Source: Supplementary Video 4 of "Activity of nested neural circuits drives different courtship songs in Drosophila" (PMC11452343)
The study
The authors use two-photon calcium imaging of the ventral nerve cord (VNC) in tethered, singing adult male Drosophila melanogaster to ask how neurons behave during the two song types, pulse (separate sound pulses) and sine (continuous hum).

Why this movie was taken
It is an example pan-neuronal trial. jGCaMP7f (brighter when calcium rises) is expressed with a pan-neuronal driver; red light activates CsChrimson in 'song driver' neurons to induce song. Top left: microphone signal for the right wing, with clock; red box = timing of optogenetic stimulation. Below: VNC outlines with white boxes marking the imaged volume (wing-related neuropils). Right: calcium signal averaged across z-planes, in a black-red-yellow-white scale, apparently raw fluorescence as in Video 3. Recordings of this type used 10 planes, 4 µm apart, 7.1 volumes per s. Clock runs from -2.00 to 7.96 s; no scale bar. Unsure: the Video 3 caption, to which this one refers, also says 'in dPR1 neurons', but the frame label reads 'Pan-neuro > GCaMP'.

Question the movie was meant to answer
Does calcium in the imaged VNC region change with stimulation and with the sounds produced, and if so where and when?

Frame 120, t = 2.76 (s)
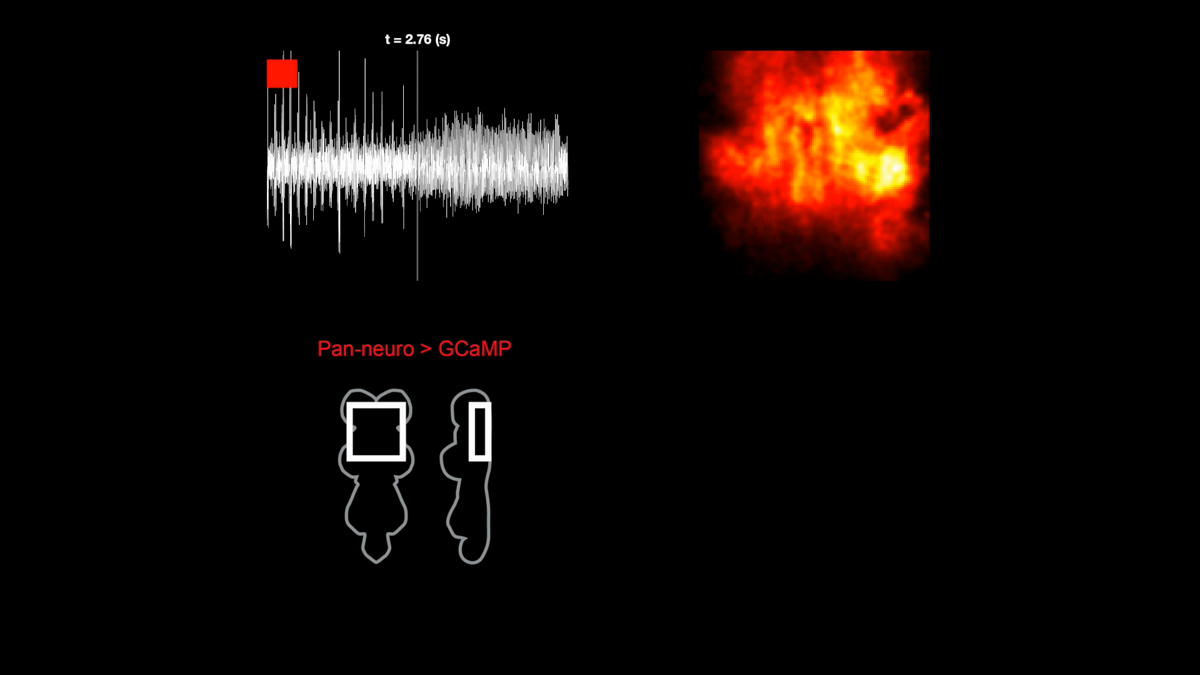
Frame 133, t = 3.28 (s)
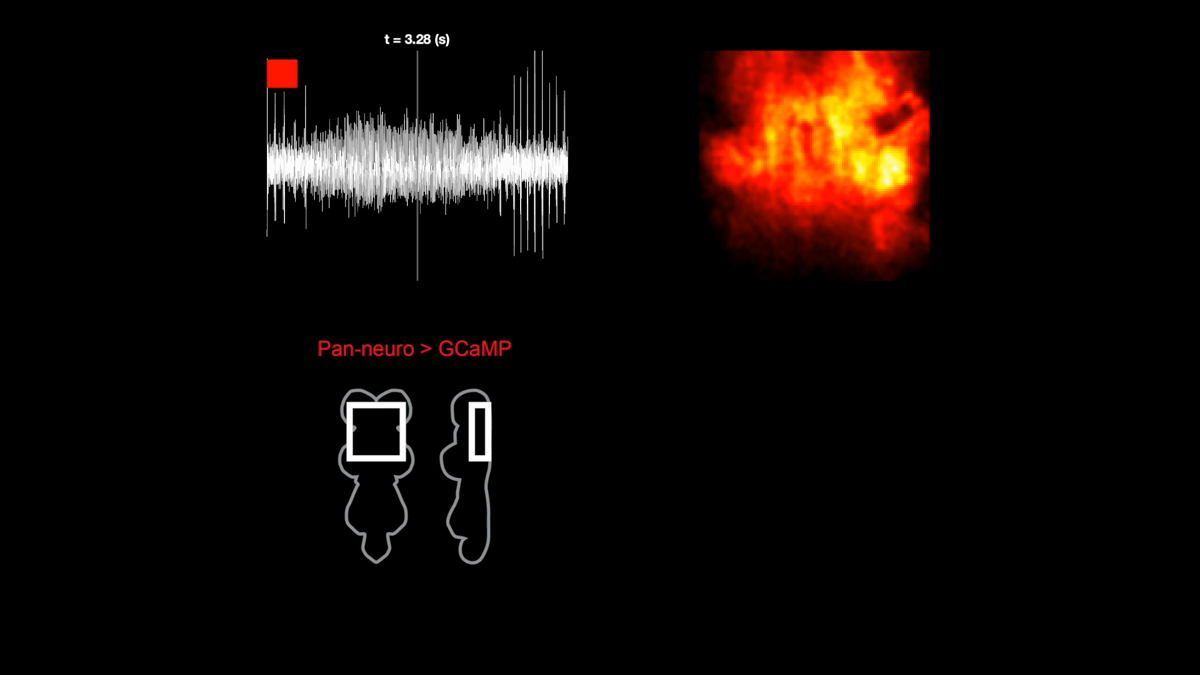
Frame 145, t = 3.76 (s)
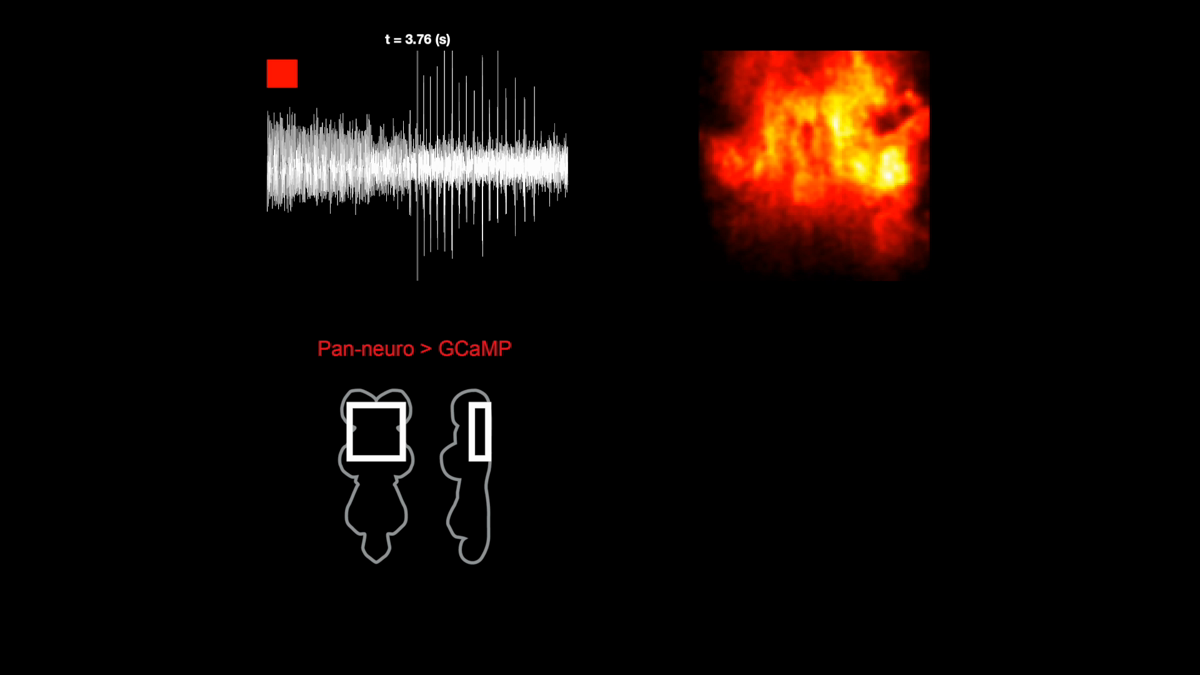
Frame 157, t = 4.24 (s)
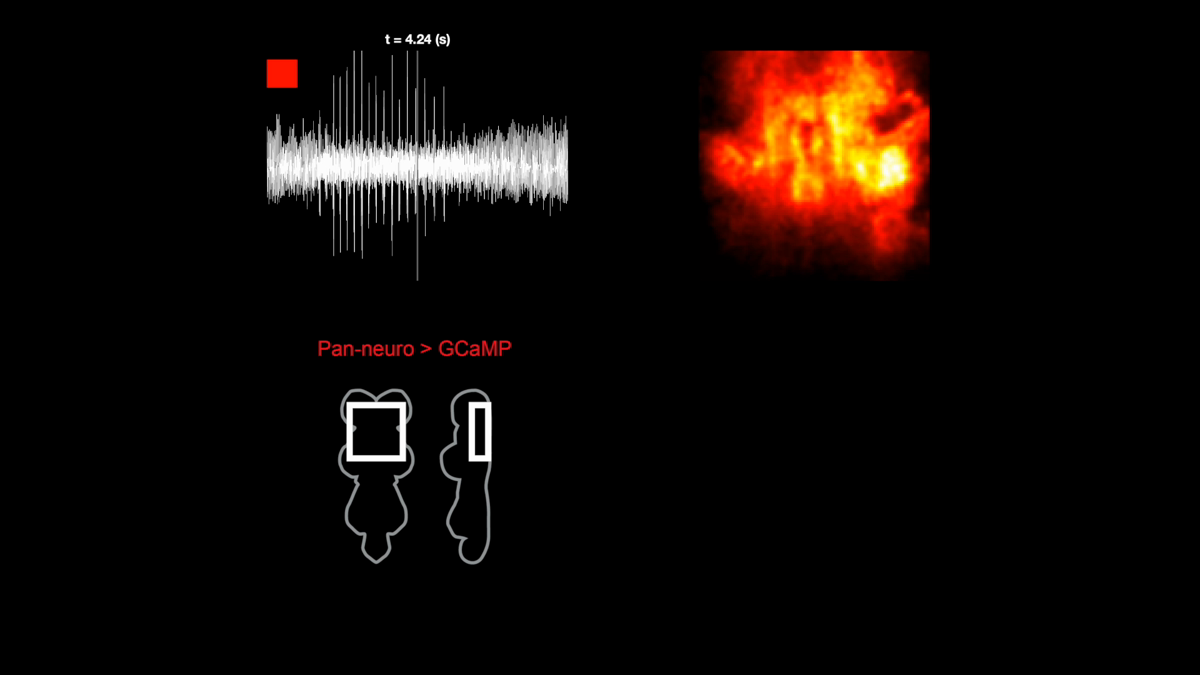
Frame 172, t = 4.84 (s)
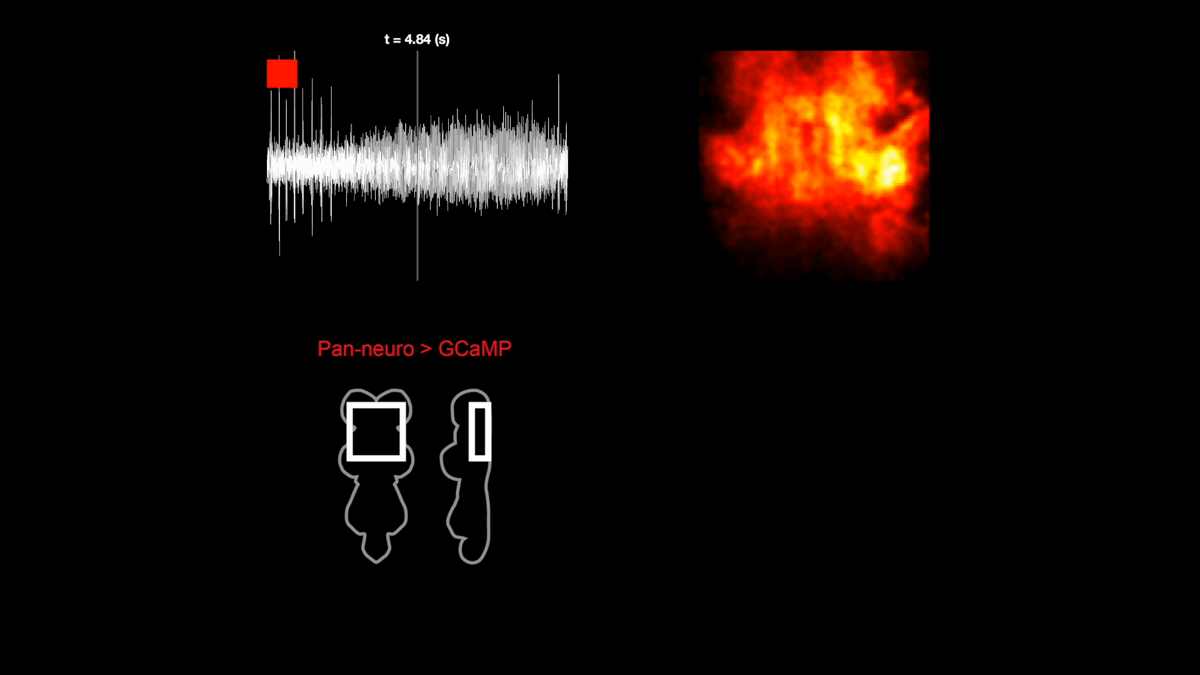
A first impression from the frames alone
Midline calcium switches with song type under unchanged light. Seen: the stimulus box stays on while this region falls in all three hums (from about 2.76, 4.5 and 6.4 s) and rises at the returns to pulse near 3.72 and 5.6 s. It starts to rise again at 7.96 s. The measured gain over baseline is about 85-90% in pulse and just under 60% in sine. Adaptation or bleaching would not recover repeatedly. Inference: a spatially restricted group of pulse-preferring neurons is switched in and out of a network that stays active. Pattern-generating interneurons, motor dendrites or pulse-evoked wing feedback could each be the source. Song-linked movement in depth is not excluded, because planes are averaged.

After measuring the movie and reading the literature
Midline nerve-cord calcium tracks fly song type
In one filmed singing male fly, calcium in a small midline strip of the nerve cord fell at all 3 switches from pulse song to hum and rose at both full returns while the driving light stayed on, which is real but is the paper's own published result.

A male fly made to sing by steady red light alternates between pulse song and a hum called sine song. Two limits come first: this is one trial of one fly, with no independent pan-neuronal movie, and no calcium-insensitive channel or wing removal can be tested here.

Within that trial the first reader's observation holds. Posterior midline signal fell at 3 of 3 switches to hum, by 0.25-0.29 of baseline, and rose at 2 of 2 complete returns to pulses. Its level is 0.80-0.89 above baseline in pulse and 0.53-0.56 in sine, against noise of 0.04. Both inner bands do the same more weakly; anterior tissue does not. The stimulus box stays on. The first reader's picture needs widening: the right lateral hotspot also switches, and left lateral tissue weakly follows. It also needs softening, because the midline stays well above baseline in hum, so 'switched out' is not shown.

Movement was tested directly. There is a small song-linked sideways shift of under half a display pixel. A motion model fitted to other tissue across the 8 planes of Video 3, the same trial, predicts a 0.6% change at the midline; 14.4% is seen. Anterior tissue, whose depth gradient is at least as steep, shows almost none. Motion fitted only to the switching sites can mimic about half of the variance, but needs a depth shift that the rest of the tissue does not show.

Of two independent recordings, dPR1 neurons in Video 1 prefer pulse; TN1A-2 neurons in Video 2 go the other way, on very little detected sine. Both agree with Fig. 1.

The inference of a pulse-preferring population within a network active in both songs is the source paper's own conclusion. Fig. 4c appears to show this trial with the midline boxed as song-selective. Population maps come from 9 dorsal flies, with both transition directions in Extended Data Fig. 6. The same site is pulse-preferring with indicator only in fru neurons, and selectivity is profoundly reduced when fru neurons are excluded. Wing removal barely changes dPR1 and TN1A-2 responses, which is indirect evidence against feedback. The cell types responsible are untested here; dPR1 and cells that it recruits are inferred candidates.

Nearest other work (PMC10600009) studied TN1 neurons alone. The finding is real, mostly read correctly, and already published; nothing substantive is left as new.

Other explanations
1. Song-linked movement, 2%. For: lateral shift of -0.41, -0.25 px between songs; a motion-only fit restricted to the switching sites reaches R2 0.49, needing a 0.78-plane shift. Against: fitting the other tissue gives only 0.09 plane and predicts 0.6% at the midline against 14.4% seen; anterior tissue has an equal or steeper depth gradient than the midline in every plane, yet shows about 0%. Non-fru flies largely lose the effect.
2. Wing sensory feedback as main source, 5%. For: no wing-cut test of pan-neuronal signal found. Against: wing removal has little effect on dPR1 and TN1A-2 responses to pIP10 stimulation (6 flies per group), and the signal needs fru neurons. Partial contribution possible.
3. Bleaching, adaptation, or GCaMP build-up, under 1%: 2 of 2 complete recoveries; authors analyse transitions to avoid build-up.
4. Altered light, under 1%: box on throughout, though it is a label, not a power reading.
5. Motor neuron dendrites: not separable in the movie; limited, not excluded, by the fru subtraction.

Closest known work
PMC11452343 (source, opened): the same result, probably the same trial, with population statistics and the fru test. Nothing substantive is left as new.
PMC10600009 (passages opened): calcium in VNC TN1 neurons during pIP10 stimulation, with groups linked to pulse or rebound sine; one cell class and a mutual-inhibition model, not a pan-neuronal map.
PMC10312520 (passages opened): silencing wing motor neurons alters pulse and sine differently; behaviour, not imaging during song.
PMC2583281 (search listing only): fru/dsx in the mesothoracic ganglion and song; genetic.

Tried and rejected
Lateral drift, saturation, repeated frames and time shifts. A depth-and-lateral motion model on the 8 planes of Video 3: explains 9% of the change outside the sites. Sine-preferring pixels: few. Strictly midline reading: rejected, the right hotspot switches and left lateral tissue weakly so. Video 2 as a strong negative: too little sine detected. An independent pan-neuronal repeat: none, Video 3 is the same trial. One script ran out of memory and was rerun.

